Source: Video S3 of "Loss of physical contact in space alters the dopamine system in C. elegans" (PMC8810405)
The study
The authors grow C. elegans in spaceflight or in simulated microgravity on a 3D clinostat, and ask how these conditions relate to dopamine signalling, movement and body length.

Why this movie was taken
It compares swimming in two strains. Top panel: N2 wild type. Bottom panel: dop-3(vs106), a loss-of-function deletion mutant of a D2-like dopamine receptor. Both are labelled "3D clinorotation for 4 day"; there is no normal-gravity panel. Per the methods, worms grew from L1 larvae to day 1 adults at 20°C in polyethylene bags of liquid medium with freeze-dried E. coli, and were filmed live in the bags through a stereomicroscope. For thrashing counts, bags were gently pushed from outside; whether that happens in this clip is not stated. Images are greyscale with no fluorescent marker; the pale, elongated shapes are worms (adults roughly 1 mm long). No clock or scale bar is visible in the frames supplied; frame interval is not given. Many frames are duplicates (about 401 of 900 distinct).

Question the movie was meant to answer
After growth under 3D clinorotation, how do wild-type and dop-3 mutant worms swim, and do they differ in body bending or thrashing?

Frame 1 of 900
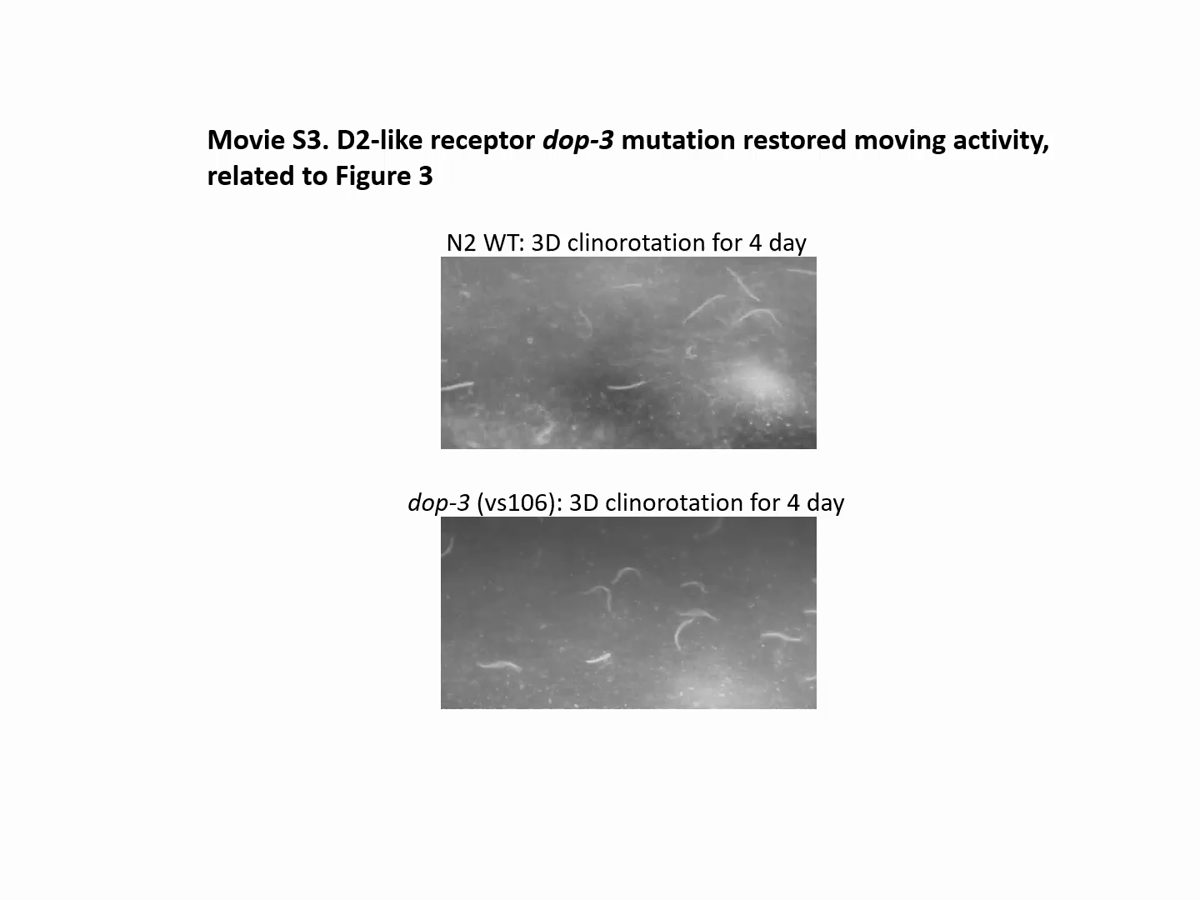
These are day 1 adult *C. elegans* suspended in liquid, where each body normally thrashes by flipping between dorsal and ventral C-shaped bends, roughly one to two cycles per second. In other work, cholinergic motor neurons contract body-wall muscle on one side while GABAergic neurons relax the opposite side, and proprioceptive feedback helps spread the bend along the body. Dopamine from eight mechanosensory neurons (CEP, ADE and PDE) tunes this circuit. DOP-3, a D2-like receptor, acts through the G protein GOA-1 in motor neurons to restrain acetylcholine release, while D1-like DOP-1 opposes it. Removing DOP-3 therefore takes away a brake, and the comparison asks whether that brake limits swimming after growth under clinorotation.

At this instant, several wild-type worms hold nearly straight or shallowly curved bodies, though at least one near the top is clearly arched. More of the *dop-3* worms are bent into deep arcs, alongside others with gentle curves. This fits stronger bending in the mutant, but a thrashing worm also passes through a straight posture between bends, and worms tilted in depth look foreshortened. One frame cannot show bending rate, so the title's "restored" activity remains the authors' claim, and without a normal-gravity panel this clip cannot test recovery to baseline.

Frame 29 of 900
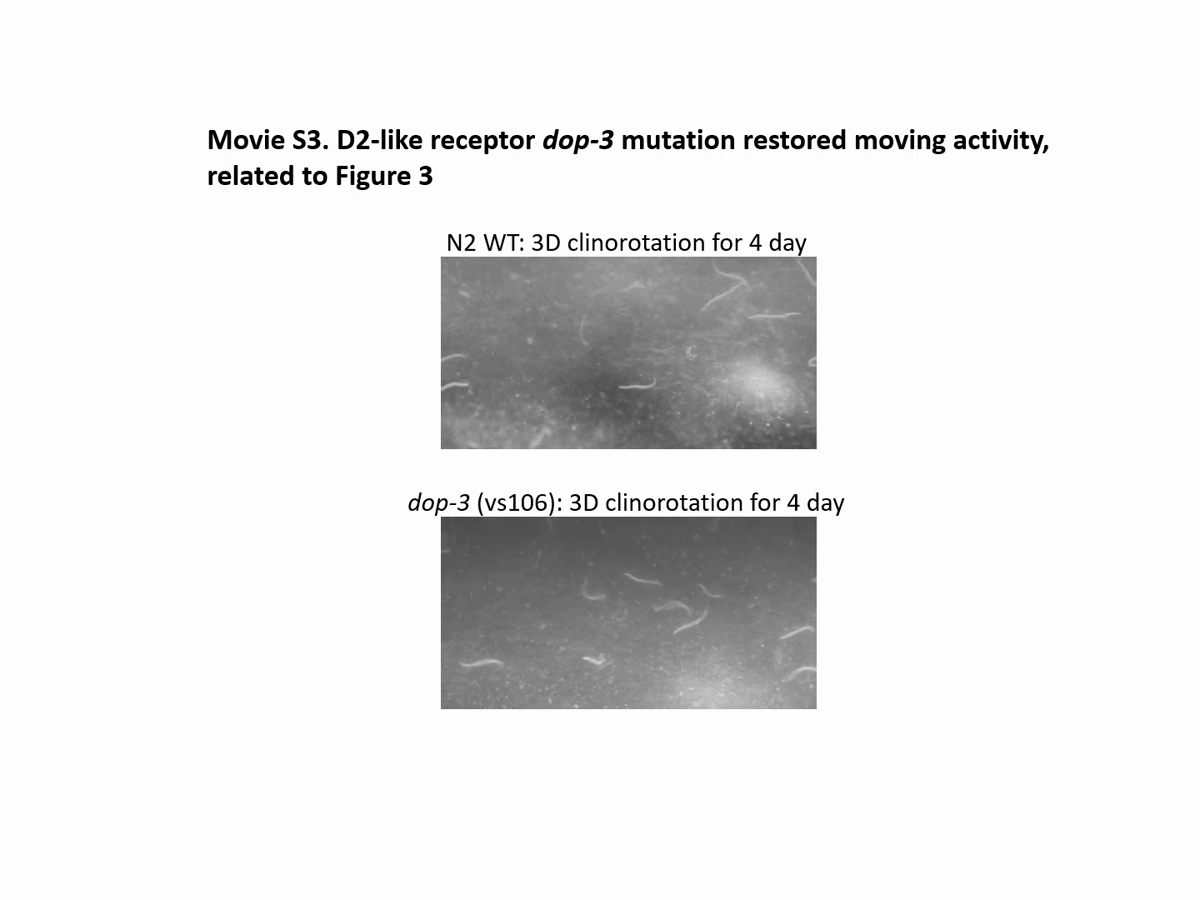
Both strains are swimming, but the *dop-3* worms keep alternating dorsal and ventral contraction while wild-type bending comes in a short burst. The mutant lying lowest and furthest left turns its arch inside out about four times, which means roughly two full bending cycles, and a small mutant to the upper right reverses about five times. A neighbouring mutant repeatedly folds and straightens. The central wild-type worm starts nearly straight, swings into a deep U, reverses into an arch within about six frames, and is almost straight again by frame 23.

Wild-type muscle can therefore bend deeply and reverse quickly: the worms near the top also pass between U, S and arch. This weakens my first-frame reading that the mutant simply bends further; the difference here is how continuously each worm beats. Probably, losing DOP-3 lifts inhibition on acetylcholine release, so motor neurons keep recruiting each side in turn. The frames show behaviour, not transmitter release, and few worms can be followed. Different playback speeds or a push on one bag could also create this contrast.

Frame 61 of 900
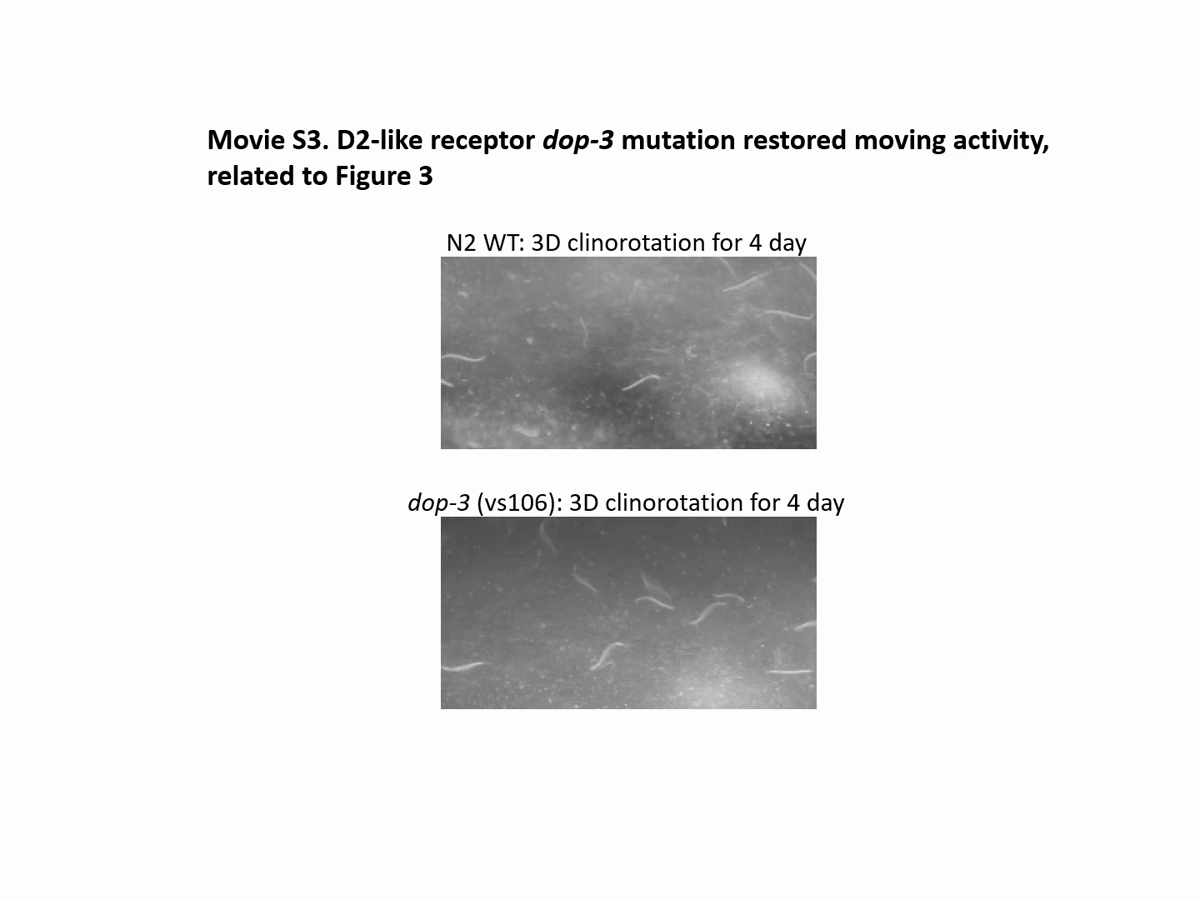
The *dop-3* worms keep alternating dorsal and ventral contraction, while wild-type swimming looks uneven from worm to worm. The mutant lowest in the middle goes from tightly folded to straight, then twice into a U and out again, ending as a long S; its lower-left neighbour also reverses its bend more than once. The central wild-type worm, which had just completed a full beat, now holds much the same shallow S through most of the interval. Wild-type worms near both edges, however, arch deeply and straighten.

These wild-type muscles can clearly contract, so slow worms probably get weaker or less frequent motor drive. In other work, *dat-1* mutants, which cannot take dopamine back up, become paralysed while swimming, and losing DOP-3 rescues them (PMC3411251). That supports DOP-3 as a swimming brake, but the clip cannot show whether clinorotation raised or lowered dopamine, or whether the central worm was merely pausing.

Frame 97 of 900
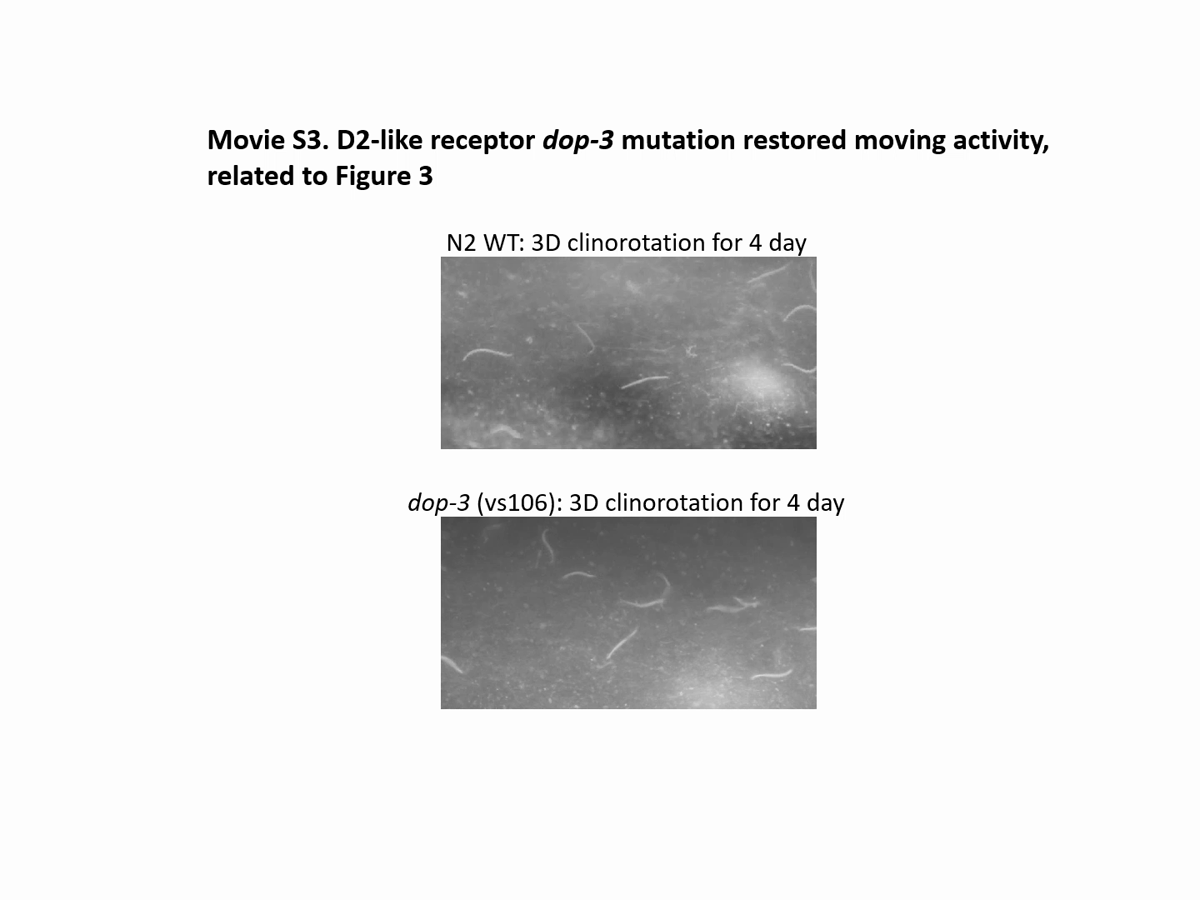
Wild-type swimming now looks like a mix of active and quiet animals rather than a uniformly slow beat. The worm near the left edge alternates through the whole interval, from arch to shallow U and back several times, reversing about as quickly as many mutants. This weakens my earlier reading that tempo alone separates the strains: this animal's circuit drives steady alternation. The central worm, however, keeps its shallow S, straightening only slightly.

Most trackable *dop-3* worms keep reshaping. One curls into a tight ring, then straightens; the lower-middle worm alternates between folded and S shapes before staying nearly straight, so mutants slow too.

In other work, *C. elegans* in liquid alternates swimming with quiescent states that last minutes, and high cholinergic signalling promotes that quiescence, with body-wall muscle uniformly contracted (PMC2834598). More acetylcholine after DOP-3 loss would therefore not simply keep worms awake, and the mutants' persistent beating fits a change in rhythmic motor drive better than escape from quiescence. The still wild-type worm could be in a short pause, injured or unequally disturbed.

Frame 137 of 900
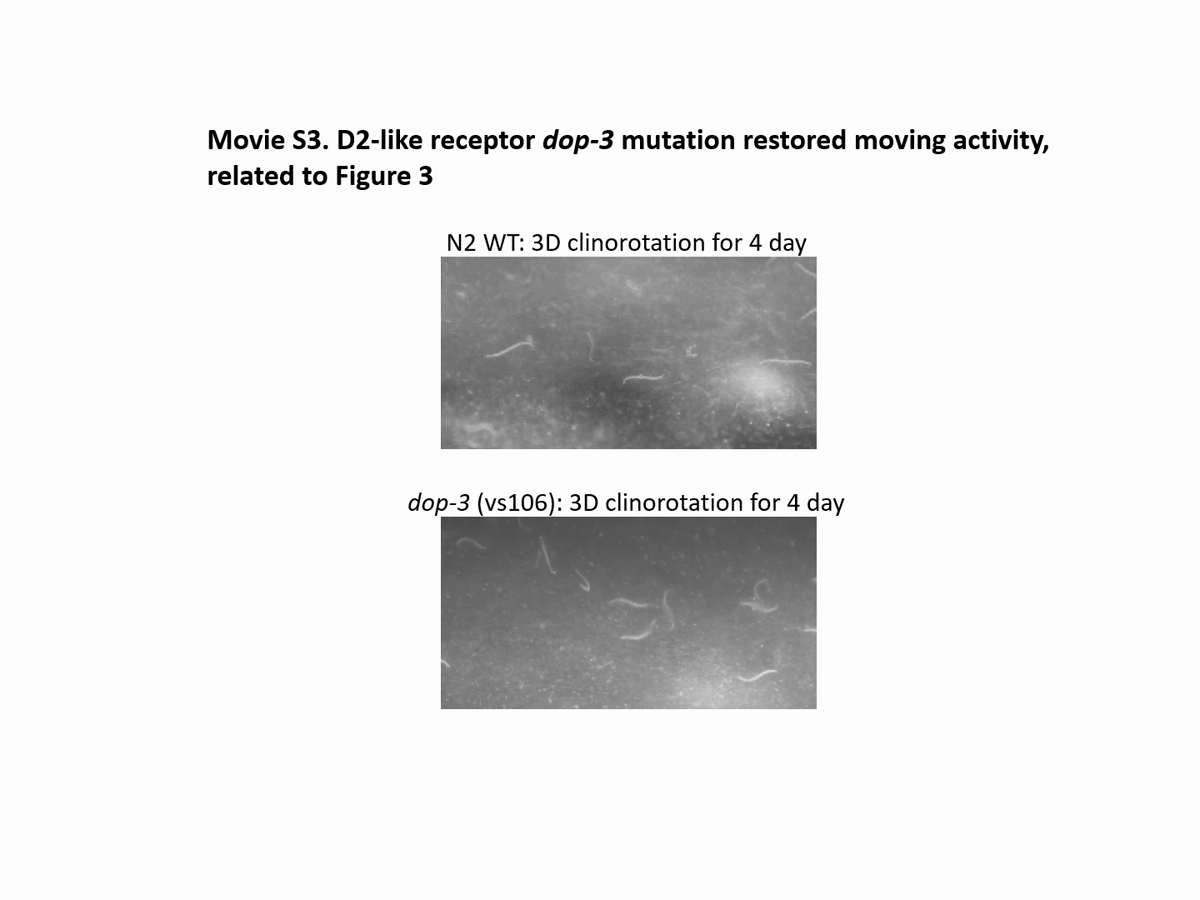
The quietest wild-type worm is starting to bend again. The central animal stays almost straight for most of the interval, then ends as an S with one end sharply hooked. This favours a long pause and makes lasting paralysis or injury harder to support. In other work, forward bends start near the head and spread backward through proprioceptive coupling between motor neurons, so the hook may be a bout restarting, although I cannot tell head from tail. Its left-hand neighbour goes from arch to shallow U and back to arch, so its rhythm generator is working.

The *dop-3* worms are not uniformly fast either. A small mutant in the upper middle folds tightly and reopens into S and J shapes, and the lower-right one is almost straight at first but then passes from U to arch, through S and back to an arch. A central one makes only shallow bends. Losing DOP-3 therefore probably shifts how often motor circuits are active rather than abolishing pauses.

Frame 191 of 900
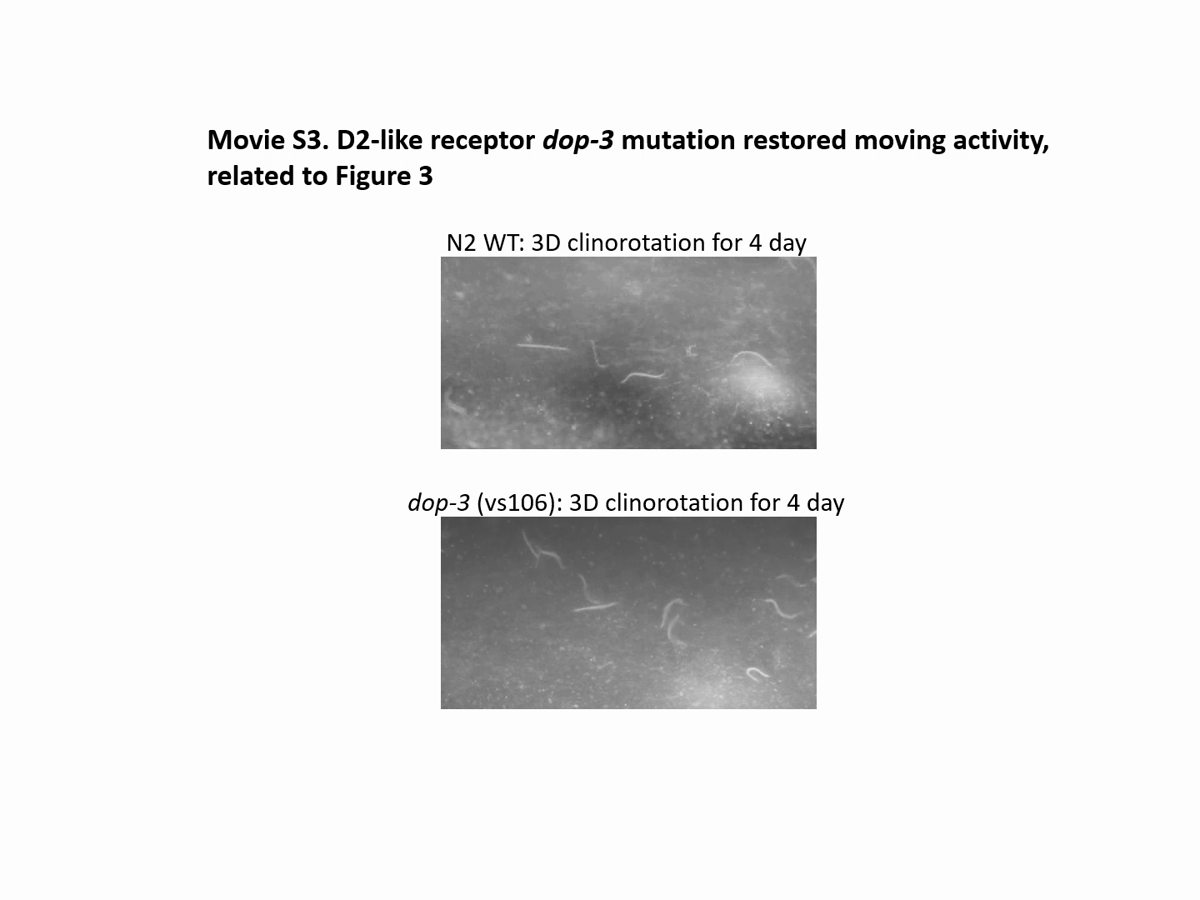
The wild-type circuit generates whole-body bends here, but its output still differs from worm to worm. The rightmost long worm alternates between arch and U about six times, flattening in between, so its motor neurons still recruit each side in turn. The left long worm also reverses about five times, from a shallow arch and U to a fuller arch and U, and shifts by about half a body length, so it is swimming, though it could also be partly carried. The central worm, whose end had just hooked, does not go on to beat: the hook relaxes into an S that it then holds almost unchanged. One bend without a following wave is probably a brief, abortive burst of motor drive rather than a restarted bout.

The *dop-3* worms show deeper folding: the lower-right mutant goes from shallow curve through S to a tight hairpin, and two central ones briefly nest as matching C shapes. Worms close together can synchronise by touch in other work, but these may merely overlap in depth. Relief of DOP-3 inhibition could strengthen such bends, though another mutant stays shallowly curved, then straightens.

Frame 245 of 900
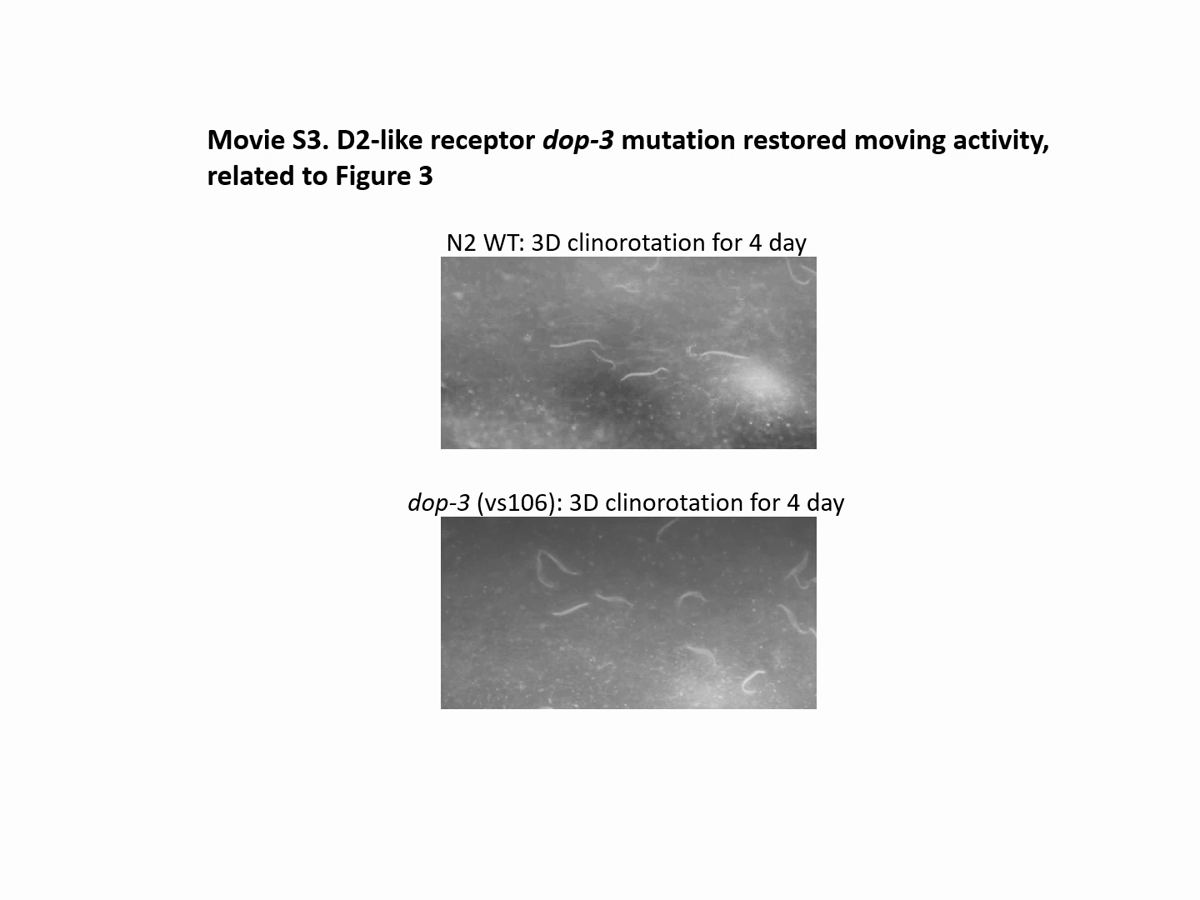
The wild-type animals split into two long worms that beat and travel and one that holds its pose. The left long worm alternates through arch, S and U about four times and advances by more than half a body length, while the rightmost worm, reversing about six times, moves the opposite way and nearby particles stay put. This favours propulsion over my suggestion at frame 191 that the left worm was being carried. The central worm below them keeps almost the same S, with no reversal at all, so it is either pausing or impaired.

The *dop-3* worms still bend more deeply: the lower-right mutant goes from hairpin to S, to a near-ring, back through S shapes, then into a hook. The two nested mutants separate and take different shapes, so lasting synchrony by touch is unlikely. Without DOP-3 inhibition, motor neurons may sustain stronger drive, but two wild-type worms beating this steadily mean the difference partly depends on which worms are sampled.

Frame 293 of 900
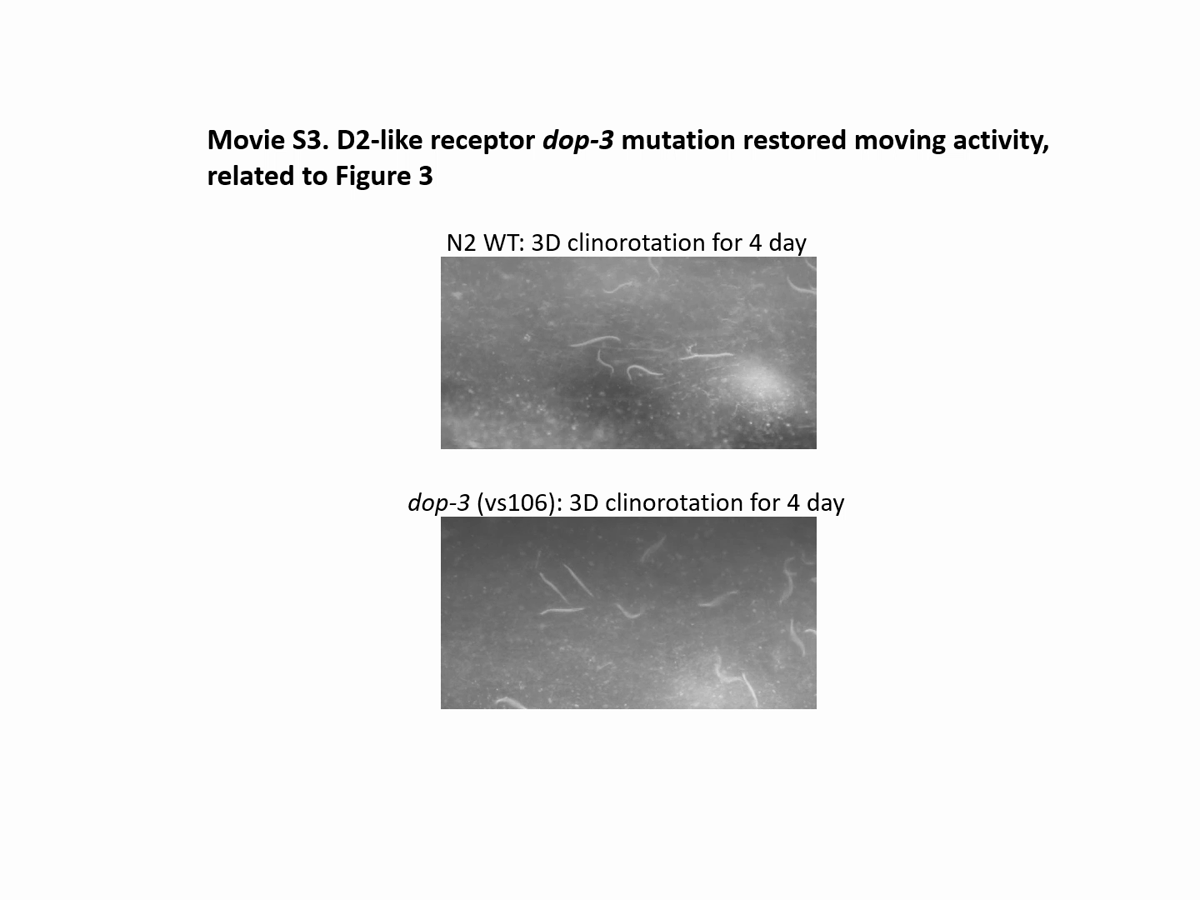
The wild-type motor circuits are more uniformly active here, which narrows the contrast between strains. The lower central worm, which had held a fixed S and perhaps looked impaired, now arches, flattens and arches again with one end hooked, so a pause fits better than lasting damage. Its small neighbour goes from a C to straight to a J. The long left worm swings repeatedly between arch and shallow U, and the rightmost worm reverses about three times while shifting the opposite way. Those opposed paths point to self-propulsion, though a shared mechanical disturbance could still have roused the quiet worm.

The *dop-3* worms still reach the tightest bends: a central one closes into a ring, then opens to a shallow U, and the lower-right mutant curls into a near-ring, straightens and bends into a C on the other side before its bends become gentler. DOP-3 therefore probably modulates drive rather than gating swimming: wild-type worms can swim with it intact, and several mutants still reverse more often.

